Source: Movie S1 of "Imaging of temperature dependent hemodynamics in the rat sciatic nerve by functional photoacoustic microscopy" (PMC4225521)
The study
The authors expose the sciatic nerve of living, isoflurane-anaesthetised adult female Wistar rats, change its temperature locally with water circulating through a tube beside it, and image blood in the nerve without contrast agents by dark-field functional photoacoustic microscopy. Core body temperature is held near 37 °C.

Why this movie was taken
To follow one fixed cross-section (B-scan, depth vertical) of the nerve through the temperature protocol: baseline, cooling (about 0.5 °C per min, then a 40 min plateau), rewarming. Laser light at 570 nm is absorbed mainly by blood, equally by oxy- and deoxy-haemoglobin, so the signal reports relative total haemoglobin (HbT). Colour scale: blue 0 to red 1. The bar at left shows temperature (18 to 33 °C), blue during cooling and red during rewarming. Stage and minutes are printed below the image, from 25 to 116 min in the usable frames. One scan takes about 28 s. The scale bar is labelled 30 µm.

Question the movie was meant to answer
Does the relative HbT signal in the nerve cross-section change with local temperature, and if so, when and where?

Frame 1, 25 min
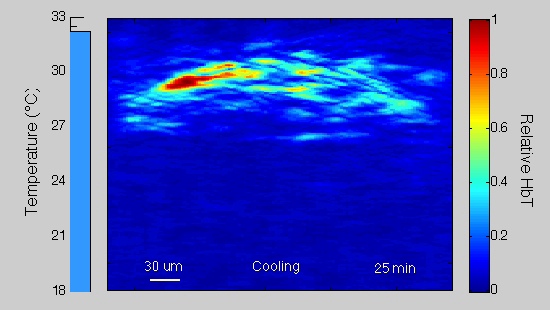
The sciatic nerve carries its own blood supply, the vasa nervorum: arterioles and venules in the outer epineurium feed and drain a sparser capillary network among the axons and Schwann cells inside the fascicles. These vessels supply the oxygen and glucose that axons need to maintain ion gradients. In other work, sympathetic fibres constrict the epineurial arterioles and CGRP-containing sensory fibres dilate them (PMC2478627), whereas endoneurial vessels have little smooth muscle and autoregulate poorly. Local cooling could therefore reduce blood content by constricting the feeding vessels, while also lowering axonal metabolic demand. With the core kept warm, the experiment mainly probes the nerve's local response.

The nerve is now at the start of cooling, at about 32 °C, and its vessels still hold plenty of blood. Haemoglobin forms a shallow arch that peaks on one flank, probably in a larger vessel or cluster, and continues across the crown to the other flank at about 0.3 to 0.7. By the printed bar the arch spans only about 0.3 mm, whereas a whole rat sciatic nerve is roughly 1 mm across (area 0.6 to 1.2 mm², PMC10339105). Either it outlines one fascicle or part of the nerve, or the bar is mislabelled. The lack of signal below it need not mean bloodless tissue, since light and detection weaken with depth. HbT reports haemoglobin content, not flow or oxygenation, and one frame cannot show whether constriction has begun.

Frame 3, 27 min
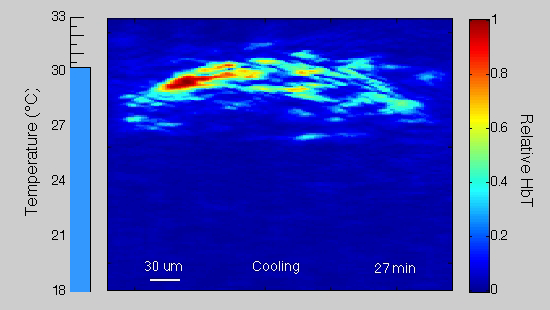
The nerve's vessels have kept their blood through the first 2 °C or so of cooling, from about 32 to 30 °C. The strongest HbT region on the flank still sits at the top of the scale, and the streaks across the crown and far flank keep their positions and strength (far-flank tip about 0.45, now 0.48). If the feeding arterioles have begun to constrict, they have not yet emptied any vessel that can be made out.

Only the weakest signal has fallen: the faint haze around and between the streaks. It falls by about a third in the depth below the nerve too, where no vessels are seen, so a change in background between scans explains it better than small vessels losing blood. Cooling also weakens the photoacoustic response, but that should dim the vessels in proportion, and they do not dim. There is therefore no vascular response to report yet; a sustained fall in the streaks themselves at lower temperatures would be needed.

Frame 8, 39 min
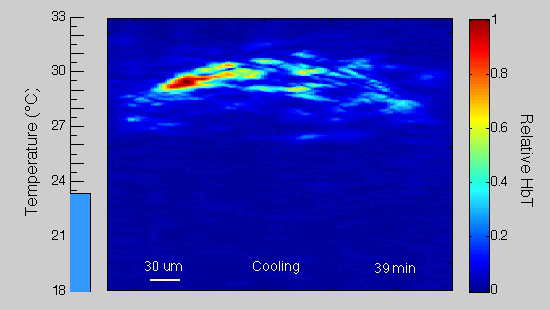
The nerve's displayed blood signal now falls steadily as it cools from about 30 to 23 °C. Summed over the section it is 97% of its 27 min value at 28 °C, 90% at 25 °C and 72% now. The weaker streaks show this most plainly, those near 0.42 dropping to about 0.28, while the large near-flank vessel keeps a core near 1. All the vessels stay in place, so tissue drift is not the cause.

The likely biology is constriction of the feeding arterioles. In skin, cooling to about 28 °C moves α2C-adrenoceptors to the smooth-muscle surface (PMC5110514); whether nerve vessels do this is a guess. Lower axonal demand could contribute, and the photoacoustic response itself should fall by perhaps a fifth.

The movie does not show that small vessels respond selectively. Streaks of equal starting strength lose the same amount beside the main vessel, at the crown and on the far flank, and the vessel-free depth below dims by the same 28%. A brightness rescaling of the whole section would look like this, whereas vessels constricting separately should not follow one curve. The main core stays at the top of the scale, so it cannot reveal a loss.

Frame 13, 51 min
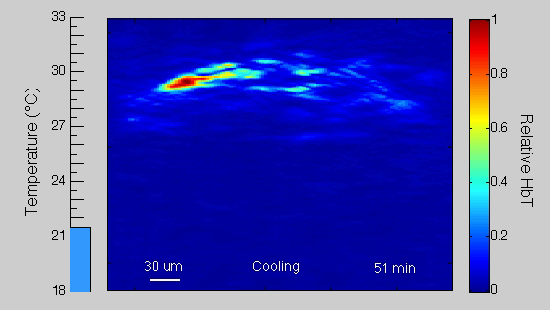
The nerve's blood signal goes on falling as it cools from about 23 to 21.5 °C, gradually rather than in one abrupt closure. Summed over the section it drops from 72% to 52% of its 27 min value. Crown streaks fall from about 0.56 to 0.44, the far-flank tip from 0.36 to 0.24 and the deeper streak from 0.2 to 0.1. The main near-flank vessel keeps a core near 1, while its margins narrow slightly.

Less than 2 °C of cooling should weaken the photoacoustic response by only several percent, so the displayed fall is larger than that effect alone. Cooling has also slowed markedly, yet the fall continues, so the vessels may respond to time spent cold as well as to temperature. Sustained arteriolar constriction could do this; slower flow could contribute, since red cells then tend to bypass narrow branches.

The larger fractional loss in weak streaks is not evidence for small-vessel constriction, however. A given starting strength still leads to the same value everywhere: streaks that were about 0.42 at 27 min are now at 0.17 to 0.18 in every part of the nerve, as a change in display scaling would also produce.

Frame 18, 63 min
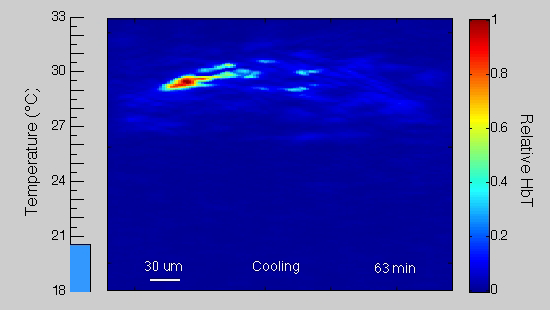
The nerve's far-flank vessels have now dropped to the bottom of the visible range, from about 0.24 to 0.1, although the tissue cooled only about 1 °C more, from 21.5 to 20.5 °C. The crown vessels shrink to a few short segments (0.44 to 0.31), the streaks leading from the main near-flank vessel weaken modestly (0.70 to 0.61), and that vessel keeps its core near 1. Summed over the section, the signal is 36% of its 27 min value.

A 1 °C drop should weaken the photoacoustic response by only a few percent, so continuing constriction upstream, or more viscous cold blood hindering red-cell entry, could contribute. The far flank is not emptying preferentially, though. Streaks there and beside the main vessel that began at the same strength have reached the same value, about 0.09; the far flank simply began weaker. A local loss of focus or light on that flank is excluded for the same reason.

Weak signals are also compressed towards 0.1 across the whole section, which makes their disappearance look sharper than their blood loss need have been. The main vessel's stability may mean only that its core sits at the top of the scale.

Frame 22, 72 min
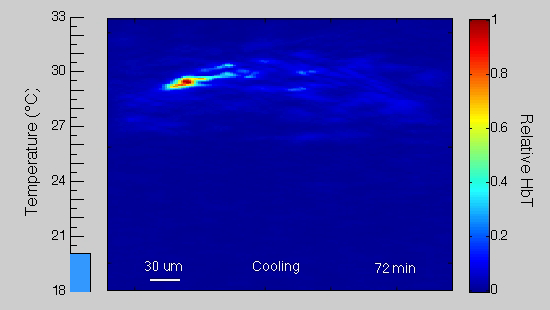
The nerve's blood signal keeps falling while its temperature barely changes, from about 20.5 to 20 °C. The brightest parts of the crown segments slip from about 0.31 to 0.24 by 70 min and 0.18 in the last scan, and the streaks leading from the main near-flank vessel weaken from 0.61 to 0.40. Summed over the section, the signal drops from 36% to 28% of its 27 min value.

Half a degree should cut the photoacoustic response by only a percent or two, so time spent cold may matter as well as temperature. Constriction that is still building upstream, or red cells slowly clearing from poorly perfused branches, could do this. The dimming again follows one curve for every part of the section, so a drift in display scaling with time is an equal alternative that this movie cannot exclude.

The main vessel keeps a core near 1, but its high-HbT region shrinks, as expected when everything below the pinned peak is lowered; loss of blood at its margins is possible but not shown. The far-flank trace stays near 0.1, close to the floor of the display. Whether rewarming reverses the fall is the next test.

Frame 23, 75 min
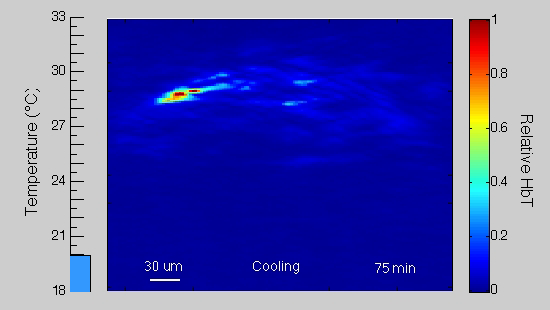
The nerve's total blood signal is about level as the tissue settles at 20 °C: allowing for the larger image, it is 96% of its 72 min value. The crown segments brighten from about 0.18 to 0.24 and the streak beside the main near-flank vessel gains a second core near 1, while the far-flank vessels stay below 0.1. There is no general refilling.

This does not show that blood loss has stopped or that arterioles are relaxing, because the image itself has changed. The same vessel pattern is now stretched by about 21% in depth but only 3% in width, which no vessel movement would produce. The fine speckle below the nerve, which had kept its pattern throughout the cooling so far, is replaced. The display or acquisition has therefore been reset, and a brightness step of this size, including the abrupt second core, could come from the reset alone. Comparisons across this point are approximate; the trend within the new alignment has to show whether the nerve is still losing blood.

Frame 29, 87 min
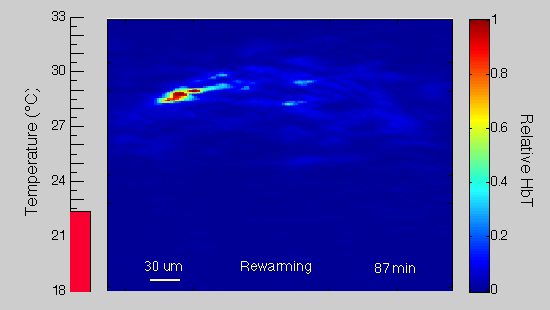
The nerve's blood signal reaches its lowest point at the end of the cold plateau, then turns within minutes of rewarming. Within the new alignment the crown segments fade from 0.24 at 75 min to 0.15 at 82 min, at just under 20 °C. As the tissue warms to about 22.4 °C they climb to 0.25 by 87 min, and the near-1 region of the main vessel expands. Summed over the section, the signal falls by a fifth and then recovers most of that. The vessels keep their positions, so alignment is not the cause.

The turn coincides with the switch from cooling to rewarming, which is the movie's best evidence that the signal follows local temperature. Arteriolar constriction is probably easing, and less viscous blood may re-enter narrow branches more readily. Warming should itself raise the photoacoustic response by roughly a tenth, enough to explain some of the brightening but probably not all.

The far-flank vessels stay near 0.08, as expected for vessels that were weaker from the outset; this is not evidence of a separate, local failure to recover. The fall from 75 to 82 min with almost no further cooling again allows an effect of time in the cold.

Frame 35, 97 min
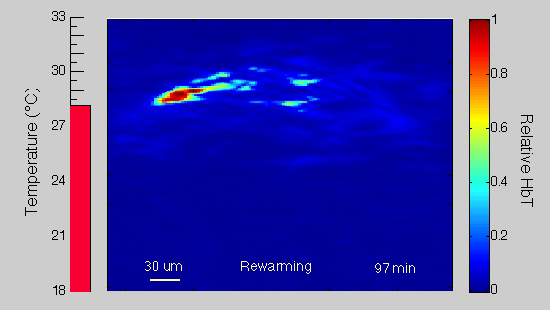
The nerve's blood signal rises steadily as it warms from about 22.4 to 28 °C, with no abrupt reopening. Crown segments climb from about 0.25 to 0.45, the near-1 region of the main vessel expands, and small segments near the crown reappear from close to background. The section's summed signal gains about a third, against perhaps a fifth expected from warming the photoacoustic response alone. Arteriolar relaxation with red cells re-entering could supply the rest, and rising axonal demand may contribute.

Recovery lags temperature across the whole section. At 28 °C during cooling, the summed signal was still 97% of its 27 min value; at the same temperature now it is roughly a third. The display change at 75 min makes that ratio approximate, but it is too small to account for so large a gap. Constriction that outlasts the cold, slow red-cell re-entry, or tissue warming later than the temperature probe could each cause it.

The far-flank vessels remain near 0.1, but they were the weaker ones before cooling, and crown streaks of comparable strength are no further ahead. Their absence is therefore part of the general lag rather than a local block or loss of focus.

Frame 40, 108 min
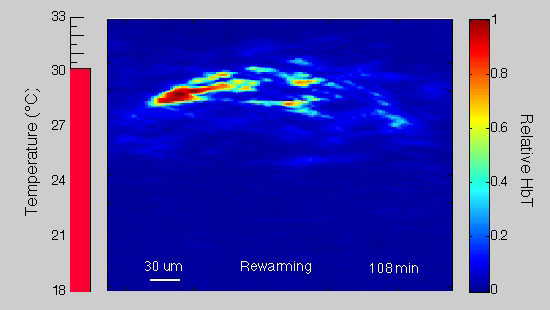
The nerve's far-flank vessels come back into view as the whole section goes on brightening. As the tissue warms from about 28 to just over 30 °C, haemoglobin reappears faintly at the deep end of that flank by 99 min (0.14) and rises to 0.24 by 104 min and about 0.3 now, with weaker patches along the old course. Crown segments climb from about 0.45 to 0.7, faint branches emerge beneath the main vessel, and the summed signal grows by more than half.

Two degrees should raise the photoacoustic response by less than a tenth, so regained red cells are a plausible cause, with upstream arterioles relaxing. The far flank's late appearance does not show that it refills later. Weak streaks beside the main vessel and at the crown emerge together with far-flank streaks of the same strength, so visibility depends on how strong each vessel's signal is, not on where it lies. Slow perfusion of distal branches or uneven warming is therefore not needed to explain the order.

The return is in the original positions, so the loss is largely reversible, though the deepest streaks remain near background. Because all parts rise along one curve, a section-wide change in display scaling remains possible.

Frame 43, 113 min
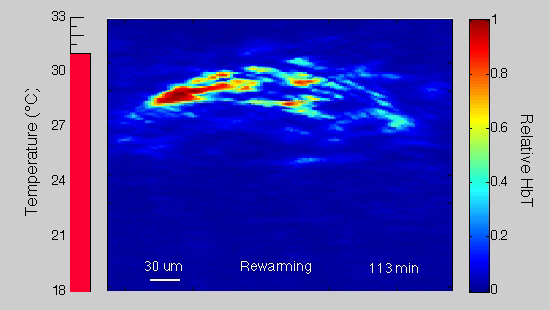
The nerve's weakest and deepest vessels now come back into view, extending the return beyond the crown and the tip of the far flank. Little changes by 109 min. By 113 min, at about 31 °C, far-flank patches join into a nearly continuous course at 0.35 to 0.45, the streak deep below the crown rises from about 0.1 to 0.2, and faint branches beneath the main near-flank vessel also strengthen. The strongest crown segments gain less, from about 0.7 to 0.8, and the main core is already at the top of the scale.

A rise of 1 °C should strengthen the photoacoustic response by only a few percent, so red cells re-entering as upstream arterioles relax could contribute. The larger gain in weak vessels does not single out narrow branches, however: streaks of equal strength gain equally in every part of the section, and even the vessel-free depth below brightens by about a third. A scale change that lifts weak signals more than strong ones would do the same.

The deepest streaks are recovering late rather than permanently lost, because they were among the weakest from the start. Far-flank content is close to its early-cooling level, although the display change at 75 min limits exact comparison.

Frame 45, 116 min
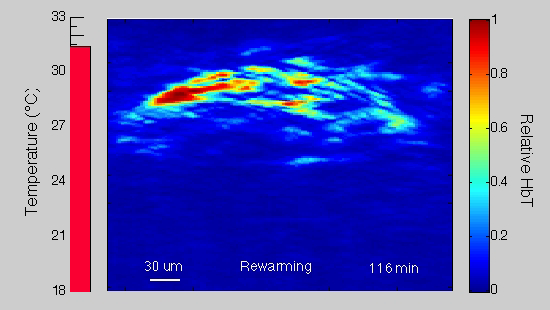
The nerve's vessels look almost fully refilled at about 31.4 °C. Weak signals gain most: haemoglobin beneath the main near-flank vessel rises from about 0.16 to 0.27, the deep streak below the crown from 0.2 to 0.3, and the far-flank tip to 0.5 along a more continuous course. A faint superficial branch appears above the crown. The main vessel and strongest crown segments barely change.

Warming by 0.4 °C should raise the photoacoustic response by only a percent or two, so continued red-cell entry as arterioles relax could explain the gain in vessels. It cannot explain the depth below the nerve, where no vessels are seen and the signal rises by about 40%. Part of this last step is therefore a display or background change that lifts weak signals everywhere.

Blood content has returned rather than clearly overshot. The section's summed signal is about 95% of its 27 min value and 82% of that at 25 min, allowing for the changed image size; crown segments are stronger than at 27 min (0.84 against 0.67), but the area of streaks above 0.2 is the same. Overall, relative HbT falls with cooling and returns with rewarming, with recovery lagging temperature across the section.

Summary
The sciatic nerve is fed by its vasa nervorum: epineurial arterioles and venules supplying finer branches that nourish axons and Schwann cells. At 25 min and about 32 °C, these vessels hold blood along a curved arch. Little changes down to 28 °C; the signal summed over the section, relative to 27 min, then falls to 90% at 34 min (25 °C), 72% at 39 min (23 °C), 52% at 51 min and 28% at 72 min (20 °C). The weakest streaks, on the far flank and deep, drop out of view first; the main near-flank vessel keeps a core at the top of the scale. The image is stretched and its background replaced at 75 min. Within the new alignment the minimum is at 82 min.

Rewarming reverses the fall within minutes. Crown vessels strengthen from 84 min, far-flank vessels reappear from 99 min and the deepest by 113 to 116 min, ending near 95% of the 27 min signal. Arteriolar constriction and relaxation are the probable cause; viscous cold blood and lower axonal demand may contribute. Vessel diameter and flow were not measured.

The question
Does it change, and when? Yes: displayed HbT falls with local cooling, is lowest at 82 min, turns as rewarming starts and largely returns by 116 min. Direction and reversibility are clear.

Where? The movie cannot say. Vessels of equal starting strength follow the same course beside the main vessel, at the crown, on the far flank and deep, to within about 0.01. Within each alignment the whole section changes along one brightness curve, the vessel-free depth below dims and brightens too, and its fine speckle keeps its pattern. The early loss and late return of far-flank and thin vessels therefore reflect their weaker signal, not a shown regional difference. Such uniformity is what rescaling of a single image would produce, so these frames alone cannot establish vessel-by-vessel change or its true size. Other limits are a main vessel pinned at the top of the scale, repeated frames, one nerve, no usable frames before cooling, no constant-temperature control, and an untested few percent per °C change in the photoacoustic response.

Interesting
1. Recovery lags temperature across the whole section. At 28 °C the summed signal is 97% of its 27 min value during cooling but about a third at 97 min. Constriction may outlast the cold, or the tissue may warm later than the probe. I am fairly confident of the lag in the display, less of its cause. Test: hold 28 °C in both directions with a probe inside the nerve, using raw signals on a fixed scale, with and without α2C-adrenoceptor blockade; in skin these receptors move to the surface of vascular smooth muscle at about 28 °C (PMC5110514).

2. The signal keeps falling on the plateau, from 36% at 63 min to 28% at 72 min with half a degree of cooling, and again from 75 to 82 min. Mouse skin cooled locally instead constricts and then recovers flow through sensory CGRP, substance P and nitric oxide (PMC4284811), and epineurial arterioles also carry CGRP fibres (PMC2478627). No such recovery is seen here before rewarming. Slow constriction or drift in display scaling could explain it; confidence is low. Test: a long plateau with time-matched uncooled nerves and CGRP receptor block.

3. Whether small vessels respond more than large ones remains open. Test: analyse unsaturated raw signals vessel by vessel from independent scans, map arterioles and venules in three dimensions, and label plasma and red cells separately.

